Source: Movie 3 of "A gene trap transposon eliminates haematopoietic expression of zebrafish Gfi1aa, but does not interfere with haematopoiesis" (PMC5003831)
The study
The authors describe the zebrafish gene trap line qmc551, in which GFP is expressed under the control of the gfi1aa promoter, and use it to study embryonic blood development.

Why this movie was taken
It is part of the basic description of the line's GFP-positive cells. Live, uninjected qmc551;flk1/kdrl:tdTom double transgenic embryos are held in agarose and filmed in the trunk by confocal timelapse. Green is qmc551 GFP, carried by primitive red blood cells and by spindle-shaped cells of the ventral wall of the dorsal aorta; red is tdTom, an endothelial reporter; overlap looks yellow. Fast circulating red cells appear as short green lines. Anterior is left, dorsal up. After a title card there are two parts: A, from 33 hpf; B, the same recording as Movie 2, from 31 hpf. Coloured circles mark followed cells (in B, green: GFP only; yellow: GFP and tdTom). Single optical sections, 1.5 or 2.1 µm thick (the caption gives both), every 3 min. The scale bar seems to read about 20 µm; a small clock is printed at lower right.

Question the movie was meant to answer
What do GFP-positive cells in and near the wall of the dorsal aorta do over several hours, and do they change position?

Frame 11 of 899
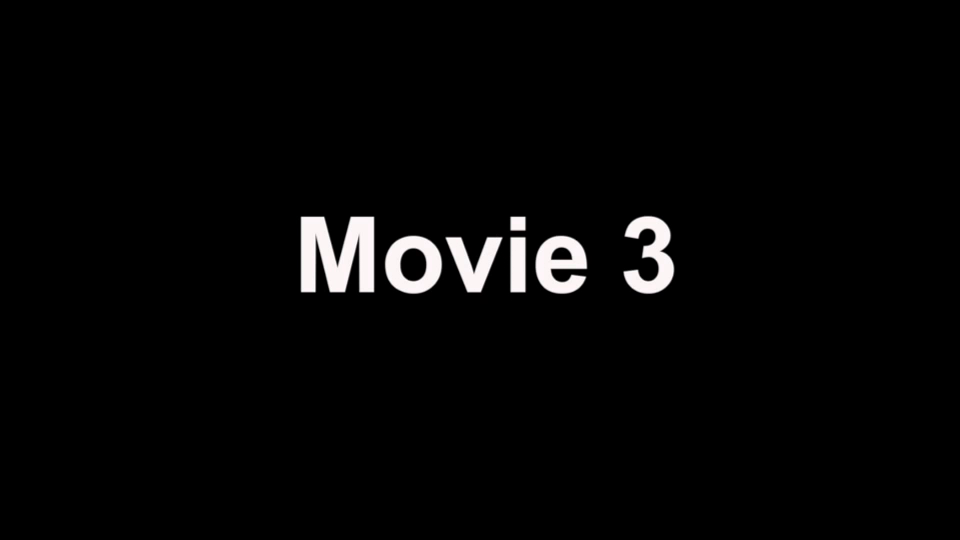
The dorsal aorta of the zebrafish trunk is both an artery and a source of blood. Its endothelial tube carries primitive red cells tailward from the heart, and the cardinal vein beneath it returns them. From other work, some endothelial cells of the aortic floor are hemogenic: under Runx1 they activate blood genes, including gfi1aa, whose relatives in mouse help shut down the endothelial programme. From roughly 30 hpf onward such cells can round up, bend out of the floor into the space between artery and vein, and detach while their neighbours close the gap. Many then enter the vein and later seed the caudal hematopoietic tissue.

Here qmc551 GFP reports gfi1aa promoter activity in primitive red cells and in spindle-shaped floor cells, while tdTomato reports kdrl-driven endothelial identity. A cell carrying both is probably endothelium with a blood programme switched on, although both proteins are long-lived and can outlast their promoters. The experiment asks whether these cells stay in the wall, leave it or move along it, starting at 33 hpf in part A and 31 hpf in part B.

This opening frame is only the title card, so it gives no evidence yet about the embryo's state.

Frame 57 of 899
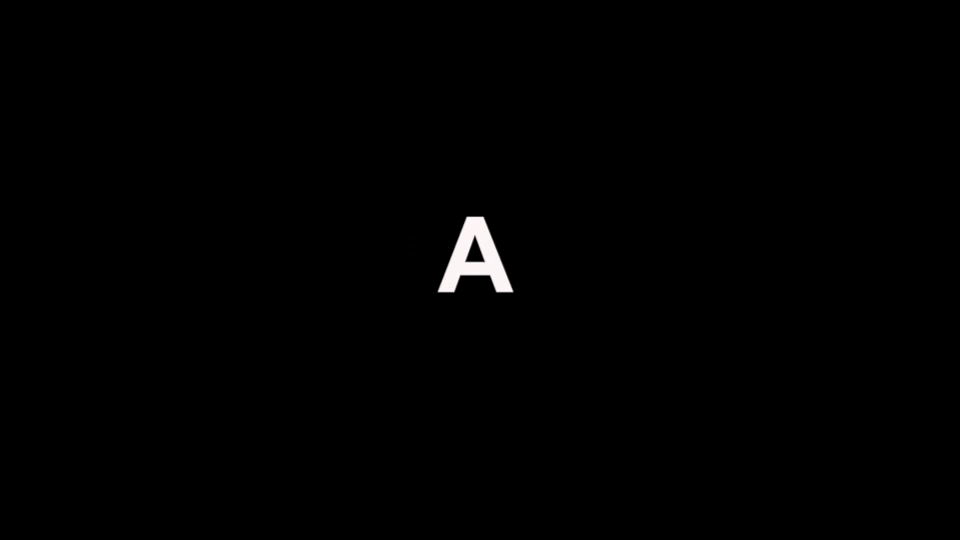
The embryo is still out of view: this card only announces part A, so nothing yet shows what the GFP-positive cells are doing. The recording that follows starts at 33 hpf, when, from other work, the aortic floor is already releasing its first blood-forming cells while flow strains the wall around them.

The sampling decides which behaviours can be read. At one section every 3 min, a primitive red cell in the stream should pass through only once, whereas a floor cell that bends out over an hour or more, or crawls along the wall, should be traceable from frame to frame. Because the section is only about 2 µm thick, thinner than a cell, a cell that vanishes may have slipped sideways out of the plane rather than left the aorta or switched off gfi1aa.

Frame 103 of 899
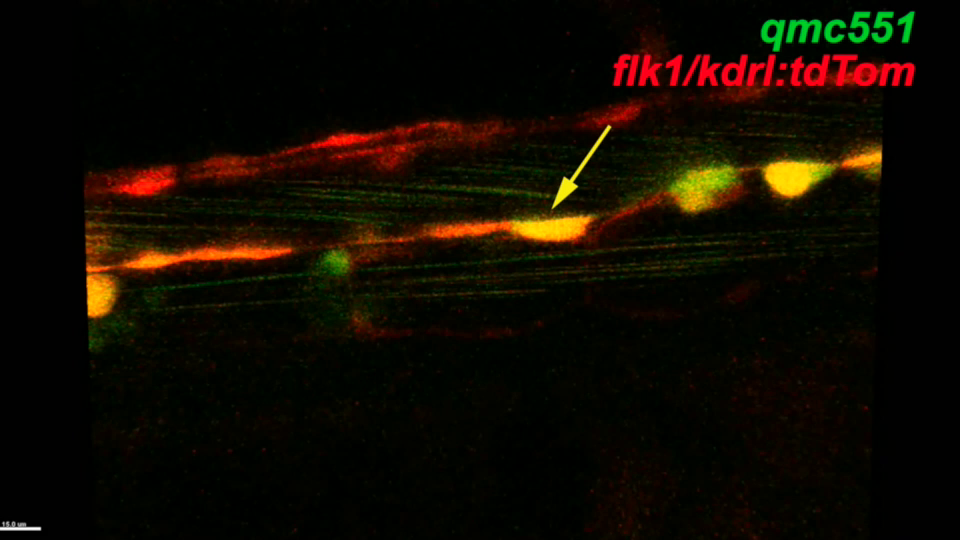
The dorsal aorta is carrying blood while its floor, and not its roof, runs the blood programme. The roof carries tdTomato alone, but several floor cells combine it with strong qmc551 GFP, so gfi1aa activity is restricted to the ventral side. From other work, ventral BMP signals together with Notch and Runx1 help set this bias. Primitive red cells streak through the aorta and through the vein below, so both vessels are perfused.

The double-positive cells differ in shape. Some lie thin and stretched along the wall; the arrowed one is flat toward the lumen and bulges ventrally, and a plumper cell tailward bulges further. These may be steps of a bend out of the floor, although one moment cannot show movement, and a dividing cell also rounds. A GFP-positive cell with little tdTomato sits just below the floor without streaking, so it is probably held there: a lodged red cell or a released blood cell.

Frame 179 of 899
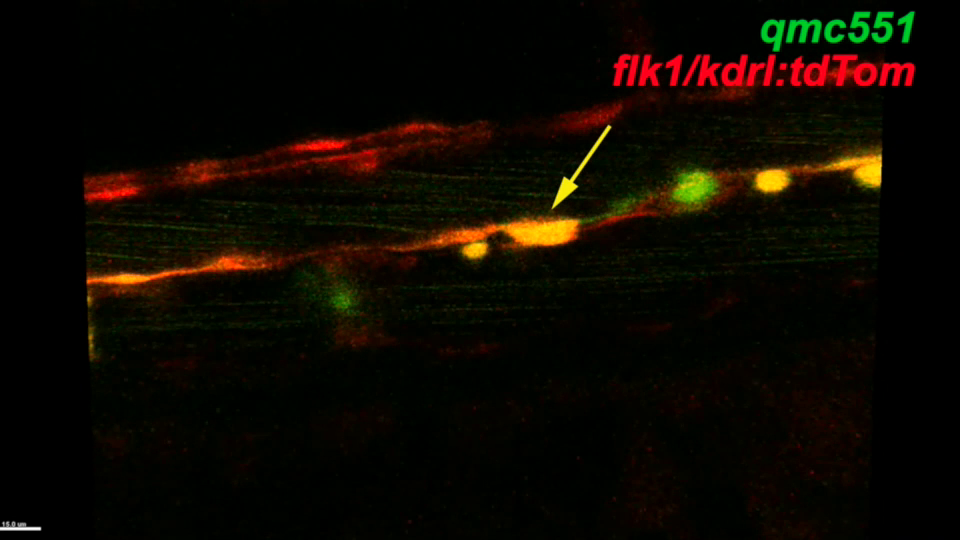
The aortic floor keeps its blood-programmed cells under tension rather than shedding them quickly. Over about 84 minutes the arrowed double-positive cell thickens, then becomes blocky, but stays joined to thin tdTomato-positive wall on both sides. Its bulge has not become a stalk, so exit, if it is coming, is incomplete. The plump cell tailward shows a smaller, rounder profile but remains at the wall; it may be rounding up or slipping from the thin section.

Beneath the floor, smaller round cells carrying both reporters are less settled. One appears toward the head, lingers, then fades; later another lies just headward of the arrowed cell. Their lack of visible wall attachments suggests released cells moving in the space between artery and vein, but no exit was seen, and identity between the two sightings is uncertain.

The GFP-rich cell below the floor loses its compact profile early, yet diffuse GFP stays at that place, beside a faint tdTomato-positive bridge running toward the vein, and a compact spot brightens there at vein level by the end. The GFP-rich material is therefore probably held there, mostly just outside the section, rather than carried away.

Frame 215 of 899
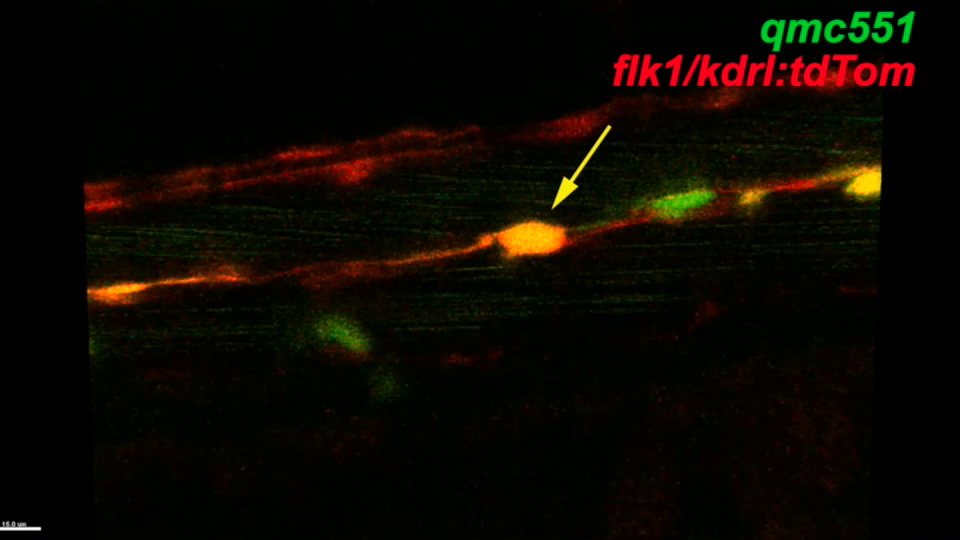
The arrowed floor cell is rounding up while still held in the aortic wall. Its blocky body, hollowed on the headward underside, becomes a compact oval, and its once flat luminal face now domes slightly into the aorta. Thin tdTomato-positive wall still joins both ends, so it has not left. Actomyosin contraction and loosening junctions probably drive the rounding, as known for emerging cells, but preparation for division would look similar. A small luminal protrusion appears once and is gone by the end, perhaps a bleb.

The small cell beneath it fades, leaving only a trace in the hollow before that fills. The rounded double-positive cell farther tailward dwindles at the wall to a small remnant; either may have slipped from the section, and fragmentation is possible for the latter.

Between them, a GFP-rich cell flattens along the floor but keeps its distance from the arrowed cell, so it adheres and moves only with the tissue. At vein level the GFP-rich material splits into two lobes. The upper one stays; the lower one sits on the ventral vein wall, fades, and a dim GFP-positive profile then appears just ventral to that wall. This is probably one motile cell leaving the vein region through its floor, although its track is interrupted.

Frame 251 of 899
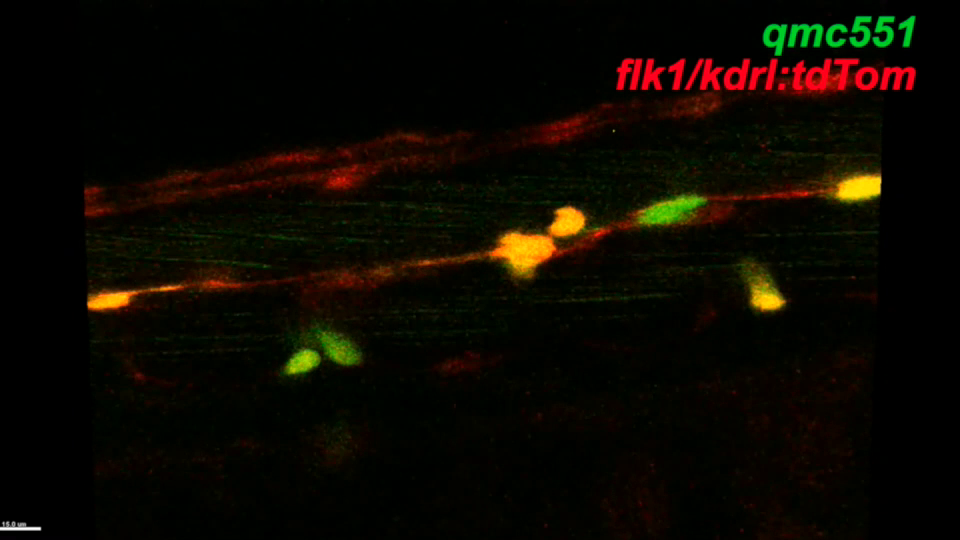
The arrowed floor cell splits into two double-positive bodies, one held in the wall and one on its luminal side. From its compact oval it becomes lumpy, pushes a lobe into the aorta, and the lobe rounds up and separates tailward. The wall-held body now bulges ventrally. The luminal body is roughly 8 µm across, the size of a small blood cell rather than a bleb, which favours division; in later embryos, floor cells can divide while emerging (PMC11136496). The knobbly outline still allows fragmentation, and no chromosomes are labelled. The body stays close despite arterial flow, so it is probably adherent or tethered.

Tailward, the supposed remnant brightens, drops below the floor, stretches toward the vein and ends as a compact body trailing a fainter tail. This looks like ventral exit from the aorta, so my fragmentation idea weakens; it had probably slipped partly out of the section. Contractility and release of adhesions probably drive it.

The GFP-rich floor cell stays adherent. Ventral to the vein, the GFP-positive cell brightens, elongates and moves deeper before fading, so it is probably migrating through tissue outside the vessels. At vein level, a second GFP-rich cell appears beside the lingering one, by division or arrival in the plane.

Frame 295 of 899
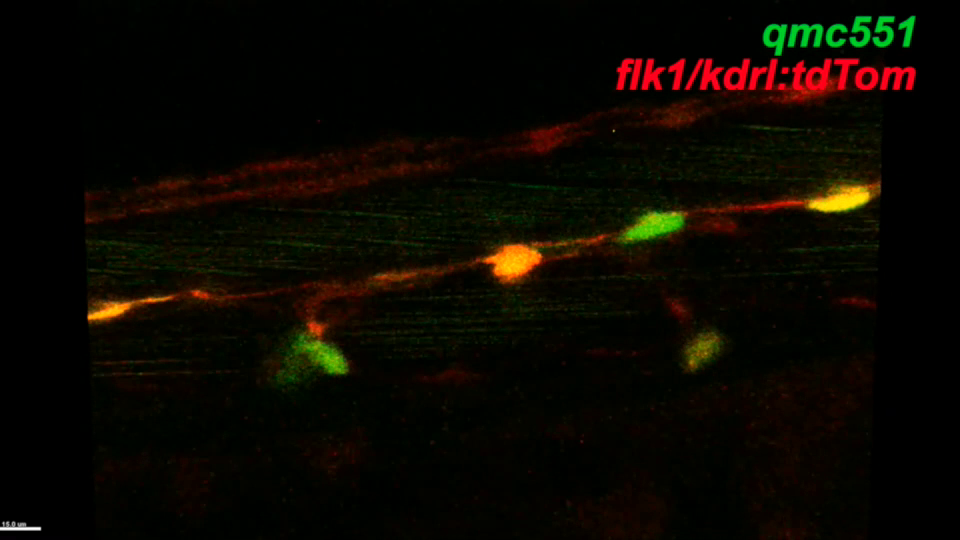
The arrowed floor cell loses its luminal body but stays in the aortic wall and again pushes ventrally. The luminal body disappears abruptly, within one sampled step, so it was probably carried off by flow, though slipping from the section or being reabsorbed also fits. The remaining cell flattens briefly, then bulges below a straight luminal edge, and ends as a ball. tdTomato-positive wall still joins it on both sides and looks doubled tailward, perhaps a neighbour reaching across, as in known emergence.

The cell that left the floor rounds and dims. A weaker double-positive profile then appears headward and closer to the vein; this could be the same cell crawling on, but they briefly seem to overlap in time, so it may be another.

The GFP-rich floor cell roughly keeps its spacing from its neighbours, so it still adheres and drifts with the tissue rather than crawling. At vein level the headward GFP-rich cell fades, and a tdTomato-positive strand now reaches its partner from the floor, probably endothelial.

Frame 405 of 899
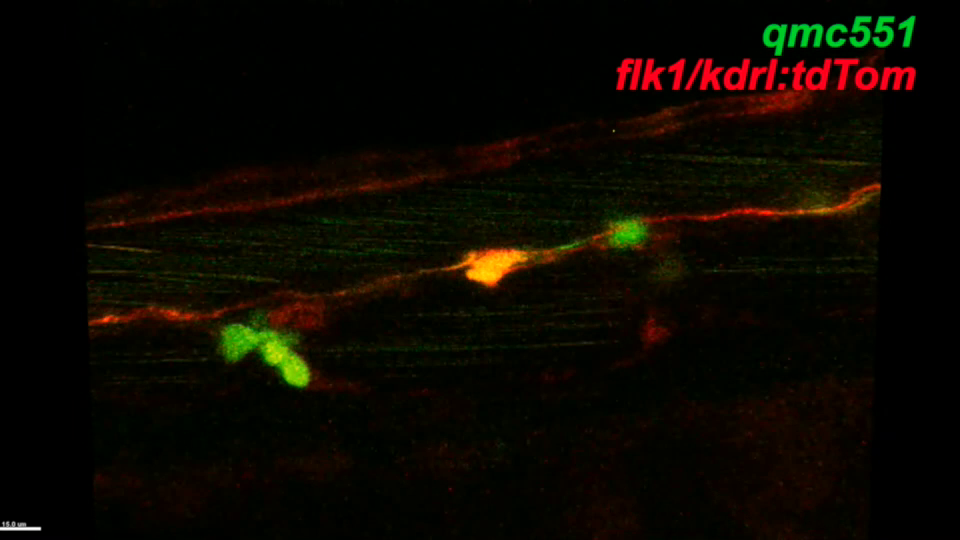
The aortic floor holds on to the arrowed double-positive cell while its double-positive neighbour tailward disappears from it. The arrowed cell changes from a ball to an angular body pointing ventrally under a flat luminal edge, with thin wall still pulling at both ends, so rounding alone has not released it. The tailward double-positive cell shortens, then is gone within one 3 min step, leaving tdTomato-rich wall running on. About half an hour later a small double-positive body lies just beneath that spot, for one sample only. Ventral exit with neighbours sealing the gap would fit, but the delay makes a different, passing cell equally likely; abrupt loss from the section also fits, because the cell lay at the field edge.

The GFP-rich floor cell thins, then becomes compact, still at the wall. GFP-rich cells appear below it in single samples at well-separated places, probably blood cells moving slowly in the vein.

At vein level, GFP-rich cells go from one compact mass to a chain of lobes reaching toward the floor, by division or gathering. Next to them the tdTomato strand becomes a plump loop; a second strand appears tailward, then breaks up, probably remodelling endothelium or endothelium crossing the section.

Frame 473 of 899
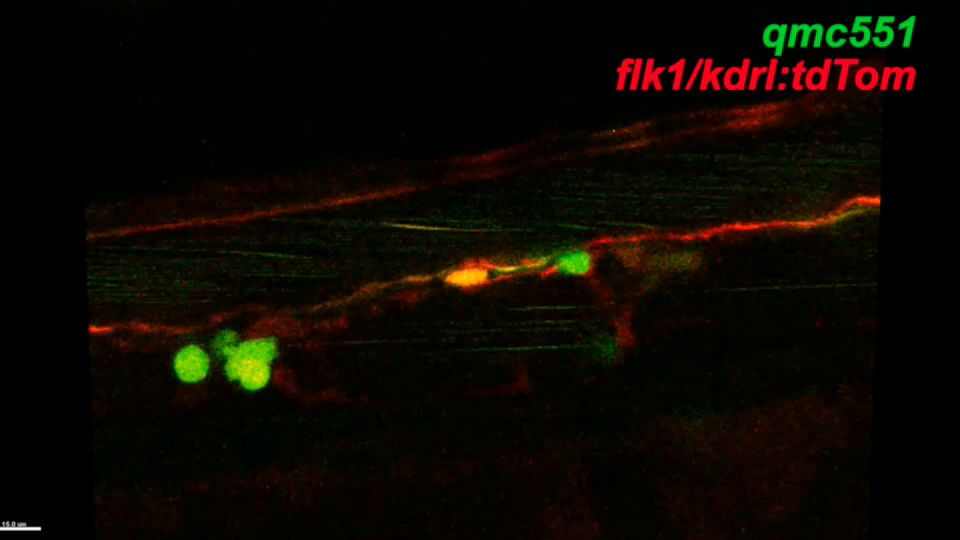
The aortic floor releases a GFP-rich cell ventrally while the arrowed double-positive cell settles back into the wall. The arrowed cell's angular ventral body shrinks to a thin spindle, still joined to wall at both ends. Bulging is therefore reversible here, or the thin section now cuts less of the cell.

The GFP-rich floor cell bulges through the ventral side of the wall, rounds up just below it and dims; a dim GFP-only body then descends over about 40 minutes until it lies at vein level. A second GFP-rich profile stays in the wall, brightens, and moves roughly 9 µm closer to the arrowed cell in about 25 minutes, at the end of a doubled tdTomato wall. Division or two overlapping cells could explain the pair, and the approach is faster than tissue drift, so this one probably crawls headward.

A dim double-positive cell wanders tailward beneath the floor, then stretches along it, and ventral to the vein a dim GFP-positive cell moves nearly 40 µm tailward in about half an hour, both suggesting crawling outside the stream. A stretched GFP-rich cell seen once is as likely a red cell slowed in the vein.

At vein level, the GFP-rich chain separates into a round headward cell and a lobed cluster that both stay, probably adherent. A tdTomato-positive pillar beside them spans the gap for about half an hour, probably endothelium.

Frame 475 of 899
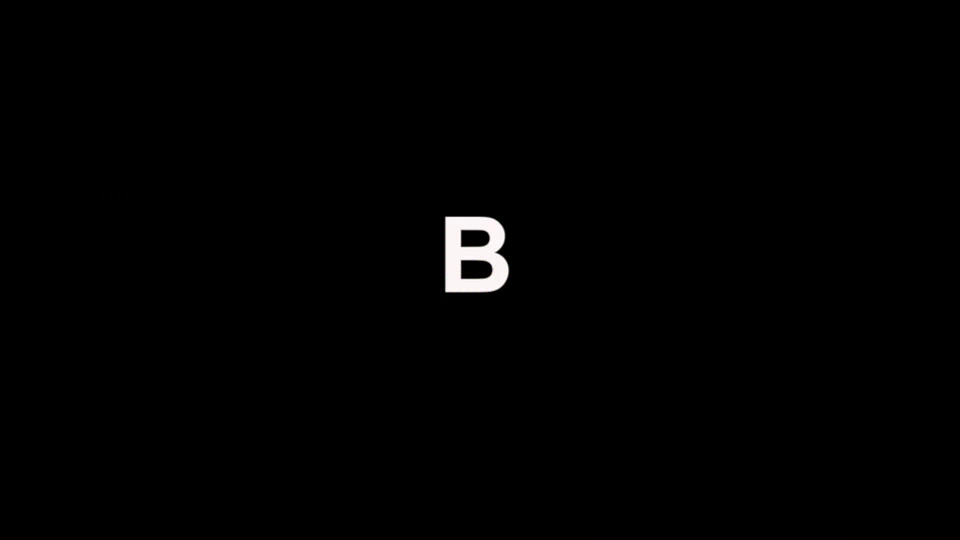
The aorta is out of view: this card closes part A and announces part B, so no cell behaviour can be read here. In part A, the arrowed double-positive cell was still in the aortic floor at the end, while the fates of its neighbours stayed uncertain.

Part B comes from a separate recording begun at 31 hpf, so its cells cannot be matched to those in part A. The card does not say how long that embryo had been filmed before the excerpt opens, so part B need not be the younger stage. From other work, exit from the aortic floor begins around 30 hpf and continues for many hours, so either excerpt may catch cells at any step of it.

The key comparison is between GFP-only and double-positive cells. Because tdTomato is long-lived, a floor cell that has recently come from kdrl-expressing endothelium should still carry it. A GFP-only cell on the floor is therefore more probably a blood cell attached there, although uneven transgene expression could also explain it.

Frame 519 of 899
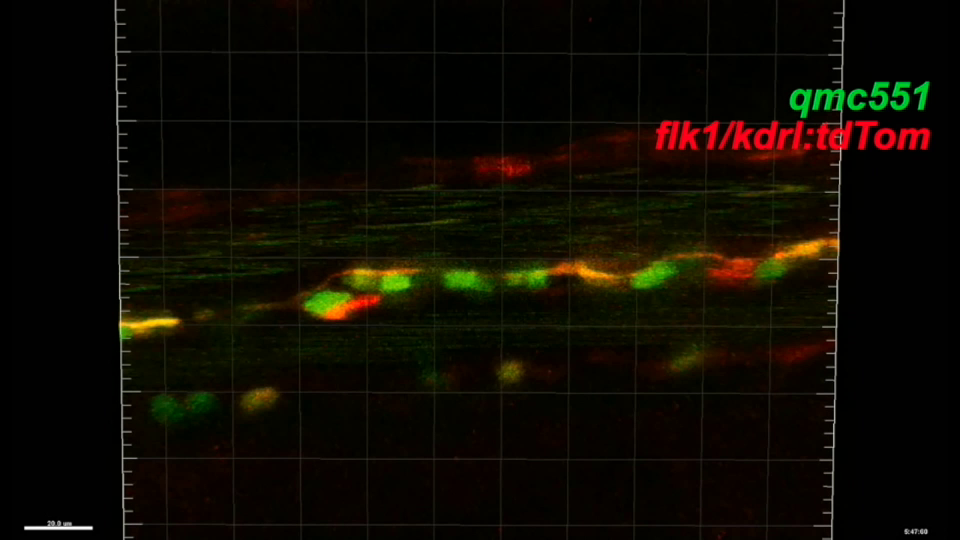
The aortic floor in this embryo is a mixed row of cells: thin double-positive spindles alternate with compact cells rich in qmc551 GFP but with little tdTomato. The clock already reads 5:47; if it counts from the start at 31 hpf, this is nearly 37 hpf, well into the period of exit. Several compact cells sit under a thin arch of tdTomato-positive wall, so they probably lie outside the lumen, squeezed between artery and vein, where flow cannot carry them off. This refines my reading of GFP-only cells as attached blood cells: they could be primitive blood cells that stayed in this gap as the vessels separated, or floor cells with weak tdTomato.

Headward, a GFP-rich ball presses against a tdTomato-rich body, with overlap at their border, suggesting a blood cell touching endothelium rather than one cell with both programmes. Primitive red cells streak through the aorta and more faintly below the floor, so both vessels carry flow. Rounded cells along the ventral side of the vein, some double-positive, do not streak and are probably adherent. This first view cannot show whether any of them move.

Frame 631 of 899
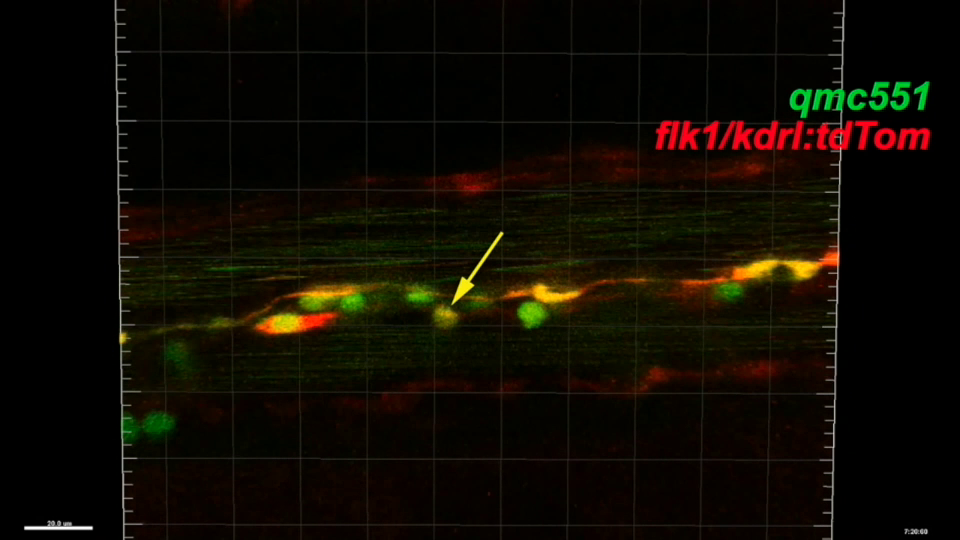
Blood-programmed cells are shifting out of the aortic floor's row and along the vein over about an hour and a half. Beneath the floor, a GFP-only cell emerges faintly, then brightens, while the floor cell tailward of it fades. Nearby, a small GFP-rich body under a double-positive spindle becomes a full ball. Both suggest descent toward the vein, though drift into the thin section could look the same.

A dim double-positive cell then appears just tailward of the first cell while that cell is still fading, and takes over its place within about 15 minutes. Because both are visible together, it is a second cell arriving in the plane, not the first one switching on tdTomato.

On the vein's ventral side, the circled double-positive cell lingers, then moves roughly 10 µm tailward and disappears. Venous blood returns toward the head, so this shift runs against the expected flow, and crawling explains it better than rolling.

The headward GFP ball now lies within the tdTomato-rich body, so my reading of two merely touching cells weakens; a single double-positive cell or close wrapping is possible. Tailward, a double-positive cell arches over a dark hollow, perhaps remodelling wall.

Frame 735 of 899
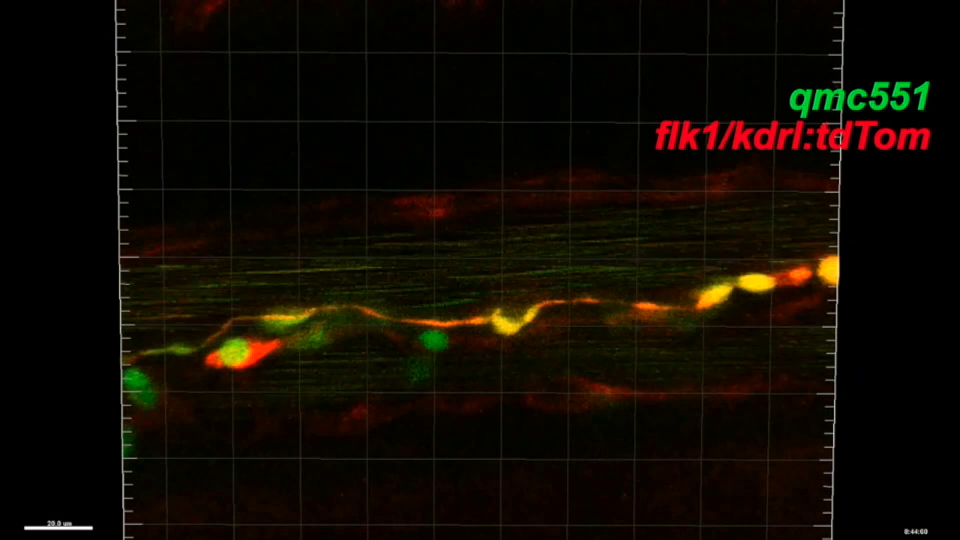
The aortic floor is losing the GFP-only cells packed beneath it while its double-positive cells stay and reshape. Over about 84 minutes the row under the arch thins. The arrowed, weakly double-positive cell first nudges headward under the floor and flattens; within one or two samples a stretched profile lies about 15 µm farther headward and lower, then vanishes. If this is one cell, it either crawled fast or was caught by the vein's headward flow. The double-positive spindle bends ventrally into a cup, hollow toward the lumen but still joined to wall at both ends. That shape is typical of floor cells preparing to exit (PMC6105311), probably through contractility, though part A showed that bulging can reverse.

In the circled area, GFP-only cells dim, then one brightens below the floor, lies beside the tdTomato-rich cell, and ends as a dim, stretched profile. This fits ventral crawling between artery and vein, or passage through the thin section. Farther tailward, another GFP-only cell appears and rounds up, then keeps its place relative to the wall; the field-wide headward shift is tissue drift.

At the tailward end, the double-positive arch resolves into two plump bodies, so my remodelling-wall reading weakens: they may be neighbours rounding up, or daughters.

